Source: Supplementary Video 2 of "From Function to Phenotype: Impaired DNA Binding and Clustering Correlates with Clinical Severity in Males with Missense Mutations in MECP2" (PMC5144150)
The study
MeCP2 is a methyl-CpG-binding protein that binds chromocentric DNA; mutations in its gene cause Rett syndrome. The authors express wild-type or mutant MeCP2-GFP in C2C12 mouse myoblasts, which have prominent chromocenters (heterochromatin clusters) and low endogenous MeCP2, and test how each mutation affects DNA binding, chromatin clustering and protein mobility.

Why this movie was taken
It is one of six fluorescence recovery after photobleaching (FRAP) movies, five of mutants and one of wild type. The caption and file order identify it as P152H; no label in the frames confirms this. Live transfected cells at 37 °C were imaged by confocal microscopy in one channel: green is MeCP2-GFP, and the bright round spots are chromocenters. The protocol is 25 pre-bleach frames, a 200 µs bleach of a chromocenter with a 405 nm laser, then at least 200 post-bleach frames at equal intervals. A figure legend gives 108.784 ms per frame, but whether this applies to the file is unsure. No clock or scale bar; 400 frames.

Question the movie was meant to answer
How does MeCP2 P152H-GFP fluorescence in a chromocenter behave over time after bleaching, and what does this say about the protein's mobility and binding?

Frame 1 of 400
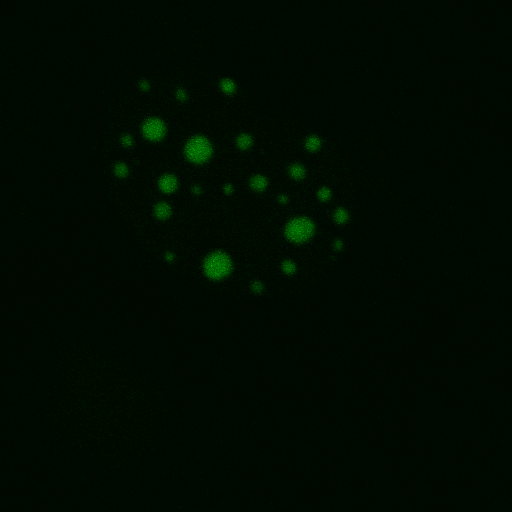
This is the nucleus of a single living myoblast, in which the MeCP2-GFP, probably the P152H mutant, sits almost entirely on chromocenters. These are clusters of pericentromeric heterochromatin from several mouse chromosomes, packed with methylated satellite DNA. MeCP2 docks there through its methyl-CpG-binding domain, and proline 152 lies in that domain, so the mutation could weaken the grip on DNA.

Before any bleach the protein is at steady state, with about two dozen chromocenters labelled. Four are much larger than the rest, and the nucleoplasm between them is barely above background. The mutant therefore still accumulates strongly on heterochromatin, and the free pool looks small. The large, round bodies fit with MeCP2 clustering chromocenters, as known from other work, although one cell cannot show that fusion happened here. The dimmer small spots may be smaller or partly out of the focal plane.

A still image cannot tell whether these molecules are locked in place or constantly unbinding and being replaced. Bleaching one chromocenter will separate the two: exchange would bring unbleached MeCP2 in from the nucleoplasm and other chromocenters, at a rate set by diffusion and by how long each molecule stays bound, while stably bound protein would leave a lasting deficit.

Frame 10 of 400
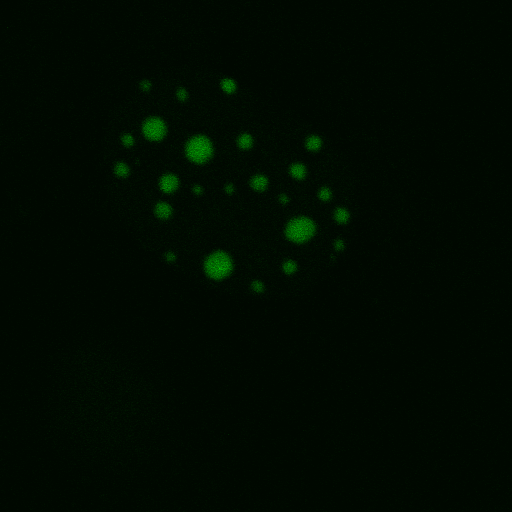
MeCP2-GFP stays at steady state on the chromocenters across these pre-bleach frames. Every cluster keeps its size, brightness and place relative to its neighbours, and the nucleoplasm stays nearly dark. If the legend's frame interval applies, this covers only about one second, too short to expect chromocenters to move through the nucleus or fuse, so their stillness says little about whether the mutant can cluster them. The whole set shifts together very slightly, which is nuclear or stage drift rather than rearrangement of the chromatin.

The constant brightness means binding and release balance at each chromocenter, but it would look the same whether molecules swap many times a second or hardly at all. It also shows that the imaging light itself causes no obvious fading so far. A sudden loss confined to one chromocenter could therefore be credited to the bleach pulse, which has not yet been delivered.

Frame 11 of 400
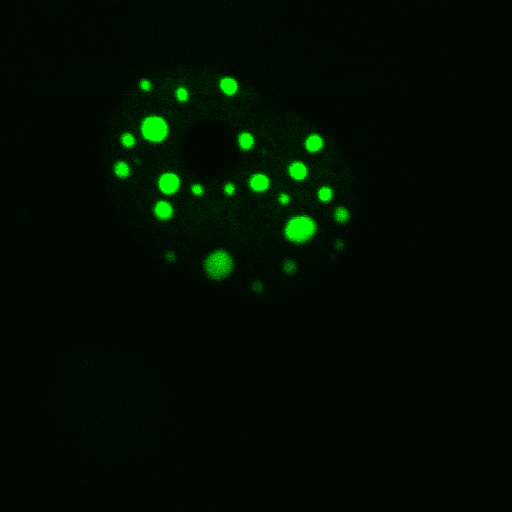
The bleach has struck one of the four largest chromocenters, wiping out its visible MeCP2-GFP within a single frame. The loss reflects destroyed or switched-off fluorophore; the heterochromatin and its bound, now dark, protein are presumably still there. It comes after ten frames rather than the 25 of the protocol, as it does in the paper's other FRAP movies.

The dark zone reaches well beyond the chromocenter's edge, so the pulse probably bleached nearby free protein too, although an adjoining nucleolus that excludes MeCP2 could contribute. No refilling is visible yet.

The rest of the nucleus has become brighter at the same instant, and not evenly. Small chromocenters in the half around the bleach brighten about five- to sixfold and the nucleoplasm there brightens strongly too, while clusters at the far end gain only about 1.2- to 1.7-fold. They cannot have gained that much protein in one frame. The background and a faint, out-of-focus neighbouring cell do not brighten, which speaks against a detector or display change. Stray 405 nm light has probably switched dim MeCP2-GFP around the target into a brighter state; reversal of blue-light dimming by 405 nm light is known for a GFP-based sensor (PMC5987426). The pulse would thus leave two marks to follow: a dark chromocenter and a bright half of the nucleus.

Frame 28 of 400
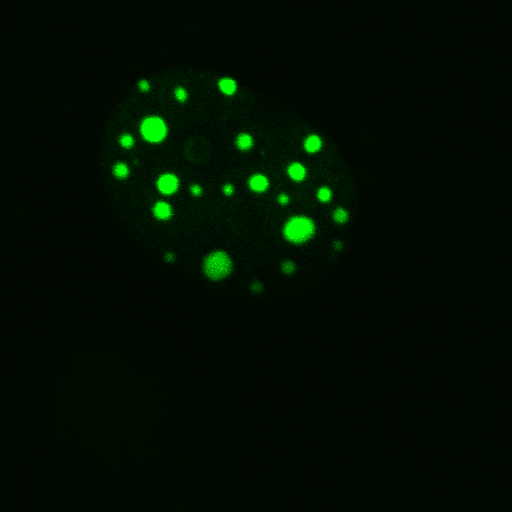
Fresh MeCP2-GFP is starting to reach the bleached chromocenter. The dark surroundings lighten first, within the first several frames, which supports the view that the pulse bleached free nucleoplasmic protein and counts against a nucleolus. A faint ring about as wide as a large chromocenter then emerges by about frame 19 and strengthens, showing that the heterochromatin is still there.

The rim lights before the core, probably because arriving molecules are captured at the first sites freed by bleached protein, so repeated binding slows their passage inward. A denser or less accessible core could look similar. Recovery is still only a trace, about two seconds in if the legend's interval applies: the disc has under a tenth of the signal expected had it brightened like its neighbours. Most sites still seem to hold dark protein or await a scarce free supply.

The bright half of the nucleus is already evening out. Small chromocenters around the bleach have lost roughly a sixth to a quarter of their signal since the pulse, while clusters at the far end brighten slightly and the nucleoplasm there rises. Opposite changes at the two ends fit brightened MeCP2 leaving the near clusters, crossing the nucleoplasm and binding far ones, so exchange is running throughout the nucleus. Pre-bleach brightness is no longer a safe reference for any single cluster.

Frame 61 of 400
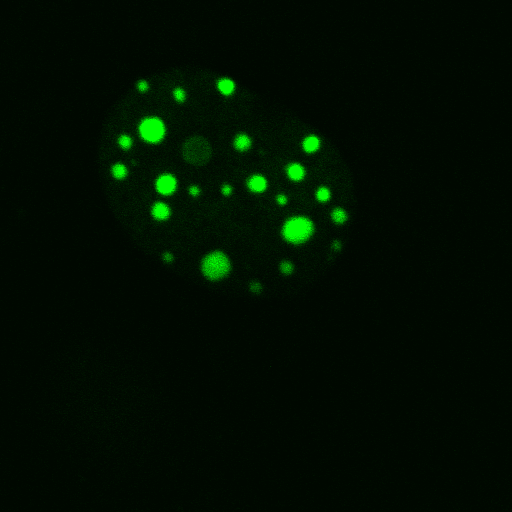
MeCP2-GFP keeps accumulating on the bleached chromocenter and is now reaching its interior. The faint ring brightens and thickens through about frame 45, and by frame 61 the core has filled to form a dim, nearly even disc with only a slightly brighter rim. A permanently inaccessible core is therefore unlikely. The inward spread fits molecules that bind, release and rebind as they work toward the centre, although a core that is merely slower to enter could look similar.

The disc now stands clearly above the nucleoplasm, so incoming protein is being retained on heterochromatin sites, presumably as dark molecules leave. Refilling is gradual, with no plateau: about five seconds after the bleach, if the legend's interval applies, the chromocenter remains far dimmer than its large neighbours. Slow release, a scarce free pool, or both could limit the rate.

Donor and receiver clusters can now be told apart. Small chromocenters nearest the bleach lose a further few to fifteen per cent, whereas those at the far end gain another tenth to quarter and the free pool becomes almost even across the nucleus. The nucleoplasm has thus mixed within seconds while the clusters still differ severalfold in brightening, which points to release from heterochromatin, rather than travel between clusters, as the slow step. The brightest chromocenters are saturated and cannot show their losses.

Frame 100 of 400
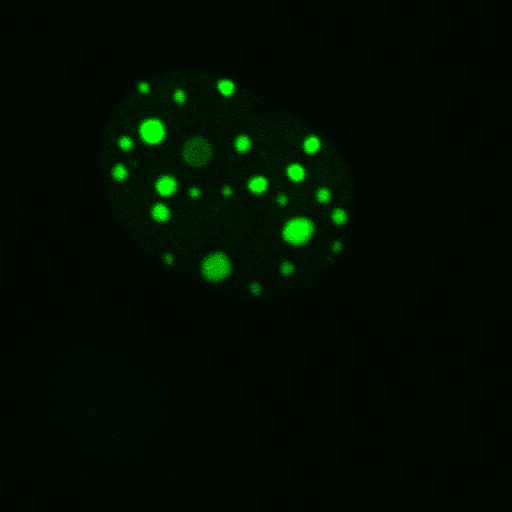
MeCP2-GFP is still exchanging at the bleached chromocenter, which brightens steadily through frame 100, by nearly half over this interval, with no plateau. Protein now appears across the whole disc almost evenly and the rim has faded, so new molecules are accumulating throughout the heterochromatin rather than mainly at its edge. With that inward gradient gone, the pace is probably set less by penetration and more by how quickly dark molecules release their sites and how much fluorescent protein the sparse nucleoplasmic pool can deliver.

About ten seconds after the bleach, if the legend's interval applies, the disc remains well below even the dimmest of the large chromocenters. It has reached only about a quarter of the signal expected had it brightened like the other clusters. The protein is therefore mobile, but much of the recovery is still to come or will not occur; a stably bound fraction cannot yet be judged.

Small chromocenters close to the bleach fade markedly, the nearest by about two fifths, while those at the far rim of the nucleus hold or gain slightly. Continued net transfer of brightened MeCP2 would produce this, although a loss so steep in one small cluster probably also includes movement out of the focal plane.

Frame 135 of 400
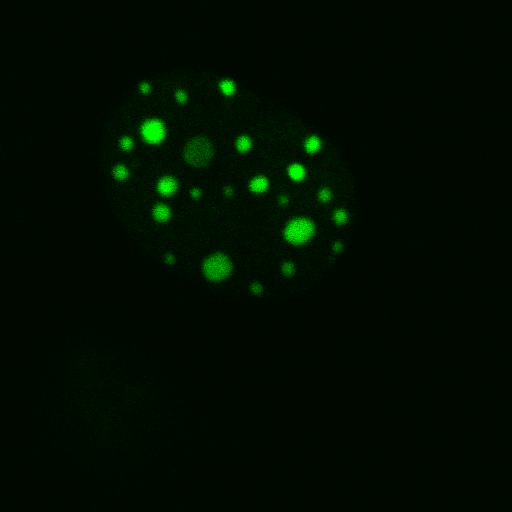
MeCP2-GFP goes on accumulating in the bleached chromocenter, more slowly than before. Its evenly filled disc gains about a sixth in brightness from frame 100 to 129, while small chromocenters near the bleach stay level or fade and those at the far end barely change. The gain therefore cannot come from a change in the whole picture and reflects real replacement of dark molecules. There is no plateau and no evidence yet of a stably bound fraction.

By frame 135 nearly all chromocenters, the bleached one included, are dimmer together, the smallest losing most, and the large ones that looked saturated now show internal grain. The faint, out-of-focus neighbouring cell does not dim at the same time. A drop this abrupt, strongest in the smallest clusters and absent next door, points to a focus shift rather than weaker excitation or donated protein.

About thirteen seconds after the bleach, if the legend's interval applies, the disc remains clearly below the dimmest large chromocenter. Many of its sites probably still hold dark MeCP2 that releases slowly, while the shared fluorescent pool is also limited.

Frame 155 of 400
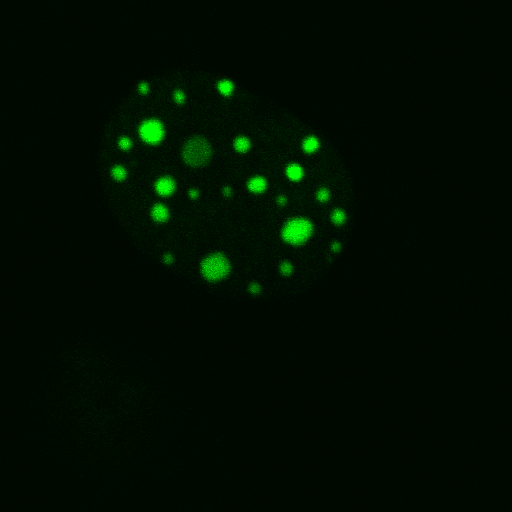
MeCP2-GFP exchange continues under a recovering focus. The bleached chromocenter brightens from frame 135 to 155, and so do all the others, so most of this rise is the nucleus returning to the focal plane. The disc, however, overshoots its level before the dip by about five per cent, whereas small chromocenters near the bleach stop about a tenth short of theirs and far ones only regain it. The difference is a small net gain by the bleached cluster, as expected if dark molecules keep being replaced.

The shared rebound supports a focus change. Photobleaching would not reverse, and chromocenters that had donated protein would not all refill together while the bleached one failed to lose any.

The useful comparison is with other chromocenters in the same frame: the disc remains well below the dimmest large one and has about three tenths of the signal expected had it brightened like the rest. Replacement of the remaining dark protein is slow, either because those molecules release their DNA sites slowly or because the fluorescent free pool is sparse. A stably bound fraction is possible but unproven. The chromocenters keep their arrangement, with no fusion visible.

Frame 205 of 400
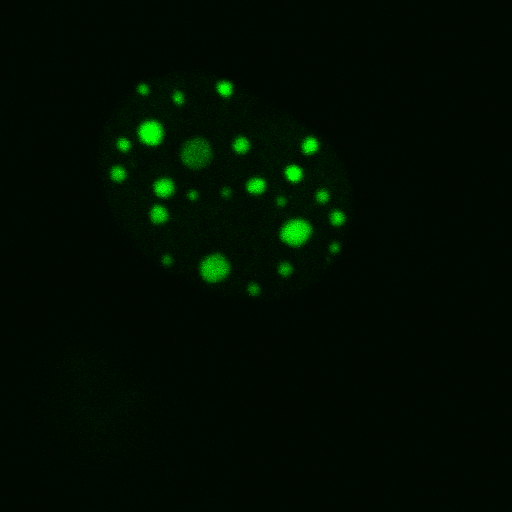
MeCP2-GFP exchange is continuing at the bleached chromocenter. The evenly filled disc gains about an eighth in brightness between frames 155 and 205, while small chromocenters in the half around the bleach lose about a tenth and those at the far end rise slightly. Weaker or stronger excitation would push all of them the same way, so these opposite trends favour real movement of fluorescent protein: out of the clusters brightened by the pulse, and into both the bleached cluster and the distant ones.

Release from the near clusters and passage through the nucleoplasm would explain their fading; gradual imaging bleach or a small focus change may add to it. The disc still sits well below the dimmest large chromocenter, about 21 seconds after the bleach if the legend's interval applies, and has a little over a third of the signal expected had it brightened like the rest. A faster early rise followed by this slower but steady gain suggests that some sites release the protein slowly, although a limited fluorescent pool could also flatten the curve. A permanently bound fraction remains unproven. The chromocenters hold their arrangement without fusing.

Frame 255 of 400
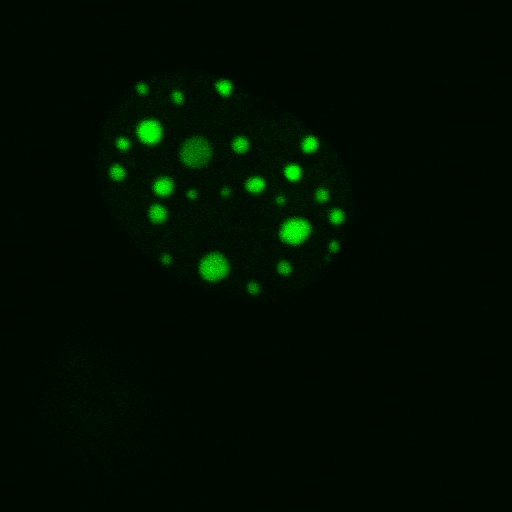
MeCP2-GFP is still accumulating in the bleached chromocenter. The evenly filled disc brightens by about a seventh from frame 205 to 255. A brief focus-like dip around frame 213, shared by all chromocenters, interrupts the rise but does not account for it, because small clusters near the bleach end the interval where they began. Far clusters rise by nearly a tenth. Fluorescent protein is therefore still moving into the sites that started with least of it, and the large early imbalance across the nucleus has nearly gone.

About 27 seconds after the bleach, if the legend's interval applies, the disc has regained roughly its own pre-bleach brightness. That is not full recovery: the pulse left the other chromocenters about two and a half times brighter than before, so the disc holds only about four tenths of what complete mixing would give. It still sits clearly below the dimmest large chromocenter. Its dark molecules have not been fully exchanged with the rest of the nucleus. Probably many mutant molecules leave the DNA slowly, with the sparse nucleoplasmic pool also limiting delivery. Slow binding and permanent binding would look alike on this timescale, but the continuing rise shows that slow release accounts for at least part of the deficit.

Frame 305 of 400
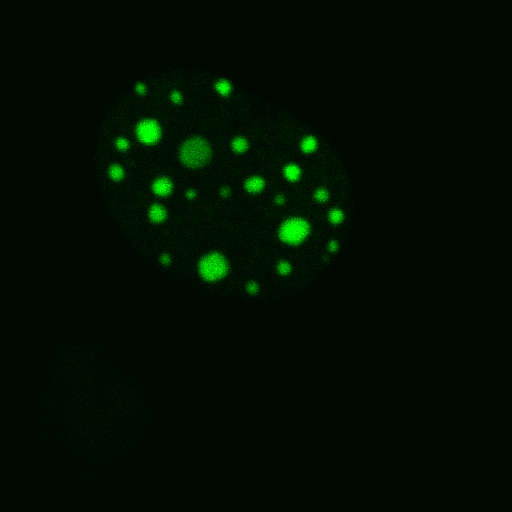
MeCP2-GFP keeps replacing dark protein on the bleached chromocenter. Its evenly filled disc gains about an eighth in brightness from frame 255 to 305. Small chromocenters near the bleach gain only a few per cent, so the disc is still catching up with them, while those at the far end and the dimmest large chromocenter rise nearly as fast as the disc does. The unbleached clusters have now converged on a similar degree of brightening wherever they lie, which means fluorescent MeCP2 has become fairly evenly shared among them.

About 32 seconds after the bleach, if the legend's interval applies, the disc remains well below its large neighbours, at a little over four tenths of the signal expected had it brightened like them. Depletion of the fluorescent pool alone would lower all chromocenters together after full mixing, so the persistent gap points to incomplete exchange. Probably a mobile fraction of the mutant has already turned over, while other molecules leave their DNA sites over much longer times, and the supply passing through the thin free pool may add delay. Whether any fraction is truly immobile remains open. The heterochromatin clusters keep their arrangement, with no fusion.

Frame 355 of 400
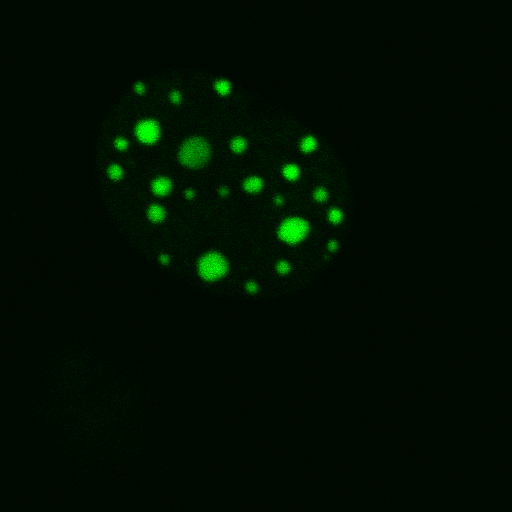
MeCP2-GFP on the bleached chromocenter has not reached a plateau. From frame 305 to 355 its evenly filled disc brightens by almost a tenth, well beyond frame-to-frame flicker, while small chromocenters near the bleach stay level and those at the far end rise about half as much. The pace is close to that of the preceding hundred frames and about a quarter of the early one, so the recovery has passed from a quick phase into a long, nearly steady creep.

About 37 seconds after the bleach, if the legend's interval applies, the disc remains well below its large neighbours, at a little under half of the signal expected had it brightened like the other clusters. The gap to the largest is probably greater than it looks, because the brightest may still be clipped. The mutant protein is thus mobile, and the molecules still missing are at least partly ones that leave slowly. Slow delivery through a scarce free pool, with rebinding on the way, could also keep the exchange incomplete. Only a longer recording would separate slow from immobile binding.

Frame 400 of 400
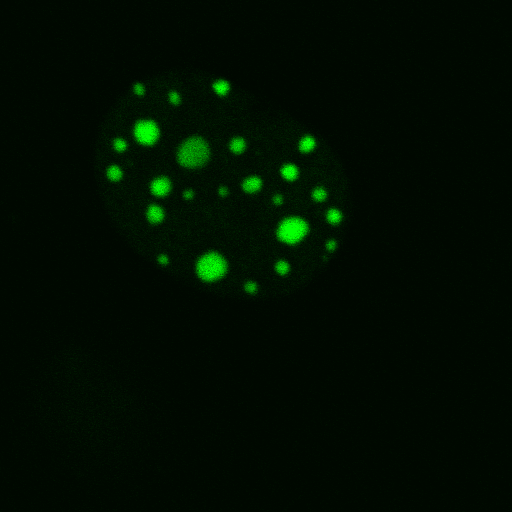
MeCP2-GFP is still accumulating in the bleached chromocenter when the movie ends. Its evenly filled disc gains about six per cent from frame 355 to 400, against two or three per cent in small unbleached chromocenters, so dark protein is still being replaced and the recovery is unfinished.

About 42 seconds after the bleach, if the legend's interval applies, the disc is about 1.3 times as bright as before the pulse, but the other chromocenters have become about 2.7 times brighter, so it has recovered roughly half of what full mixing would give. Over the whole recording, the mutant, probably P152H, entered rim first, filled the core, then kept rising slowly. At least part of it unbinds and is replaced within seconds, while the rest leaves over tens of seconds or longer, with the sparse nucleoplasmic pool perhaps limiting delivery. A small permanently bound fraction is neither shown nor excluded.

The disc also ends nearly a fifth wider in radius than before the pulse, whereas large chromocenters that can be measured widened only by about three to five per cent. The heterochromatin there may have loosened after the 405 nm exposure. The clusters kept their arrangement without fusing, but these seconds are too short to test clustering.

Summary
MeCP2-GFP, probably the P152H mutant, concentrates on chromocenters, whose methylated satellite DNA holds it, while a thin nucleoplasmic pool links them by diffusion. Distribution is steady before the pulse at frame 11, which darkens one large chromocenter and the free protein around it, leaving its chromatin and dark protein presumably in place. The same pulse makes MeCP2-GFP in the surrounding half of the nucleus several times brighter, probably by photoswitching. The other times assume 108.784 ms per frame. Within about 2 s (frame 28), fluorescent protein marks the chromocenter's rim; by about 5 s (frame 61) it has reached the core, and by about 10 s (frame 100) it fills the disc almost evenly. This fits molecules that bind, release and rebind as they move inward. The gain then slows to about a quarter of its early pace but never stops (frames 130 to 400). Meanwhile the clusters brightened by the pulse fade and distant ones brighten, until all unbleached clusters are similarly raised (by about frame 305). MeCP2 is therefore exchanged across the whole nucleus within tens of seconds. No chromocenters fuse.

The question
Fluorescence in the bleached chromocenter recovers from almost nothing (frame 11), through a ring (frame 28), to an even disc (frame 100), and is still rising at frame 400. The protein is mobile and binds reversibly, yet still accumulates strongly on heterochromatin. Judged against the brightening of the other clusters, recovery is about a quarter at 10 s, four tenths at 27 s and half at 42 s. These values are approximate, because the pulse raised brightness unevenly and many clusters were clipped early. There is a fast part and a slow part; slow and permanent binding cannot be separated, but the continued rise means that at least some of the deficit is slow release or slow supply. In the paper's other movies, one cell each and assuming equal frame intervals, the wild-type chromocenter refills about as slowly at first (about a fifth by frame 100) and somewhat less by frame 300 (about three tenths, against four for this mutant). P152R, T158M and R111G reach more than half within about twenty frames. In this cell the protein thus behaves much more like wild type than like those fast mutants, perhaps slightly more loosely held; several cells are needed.

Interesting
First, the bleach pulse brightens the nucleus around its target, and that brightness then spreads (frames 11 to 305). The background and an out-of-focus neighbouring cell do not brighten, and the wild-type movie shows a similar halo around its own bleach site, so stray 405 nm light probably switched dim GFP to a brighter state. The movie then doubles as a photoactivation experiment: the nucleoplasm evens out within seconds, the chromocenters over tens of seconds, so release from heterochromatin is probably the slow step. I am fairly sure of the spread, less of the photochemistry; focus drift adds to the fading of some small clusters. Repeating the pulse in fixed cells, or using a tag that does not photoswitch (PMC4169462), would test it.

Second, the chromocenter refills from rim to core (frames 17 to 61). This could mean repeated capture slows entry, or that the core is denser. I am fairly sure of the pattern, less of the cause. Bleaching half a chromocenter, or comparing an inert GFP with the mutant, would test it.

Third, the bleached disc is nearly a fifth wider in radius than before the pulse, from early refilling to the end (frames 61 to 400), while two other large chromocenters widen by about three to five per cent. Discs in the P152A, P152R and wild-type movies widen too. Chromatin there could be loosening after laser damage; local decompaction of heterochromatin after laser microirradiation is known (PMC6949026). Confidence is moderate in the widening and low in the cause. A DNA or histone label, z-stacks and lower laser doses would test it.

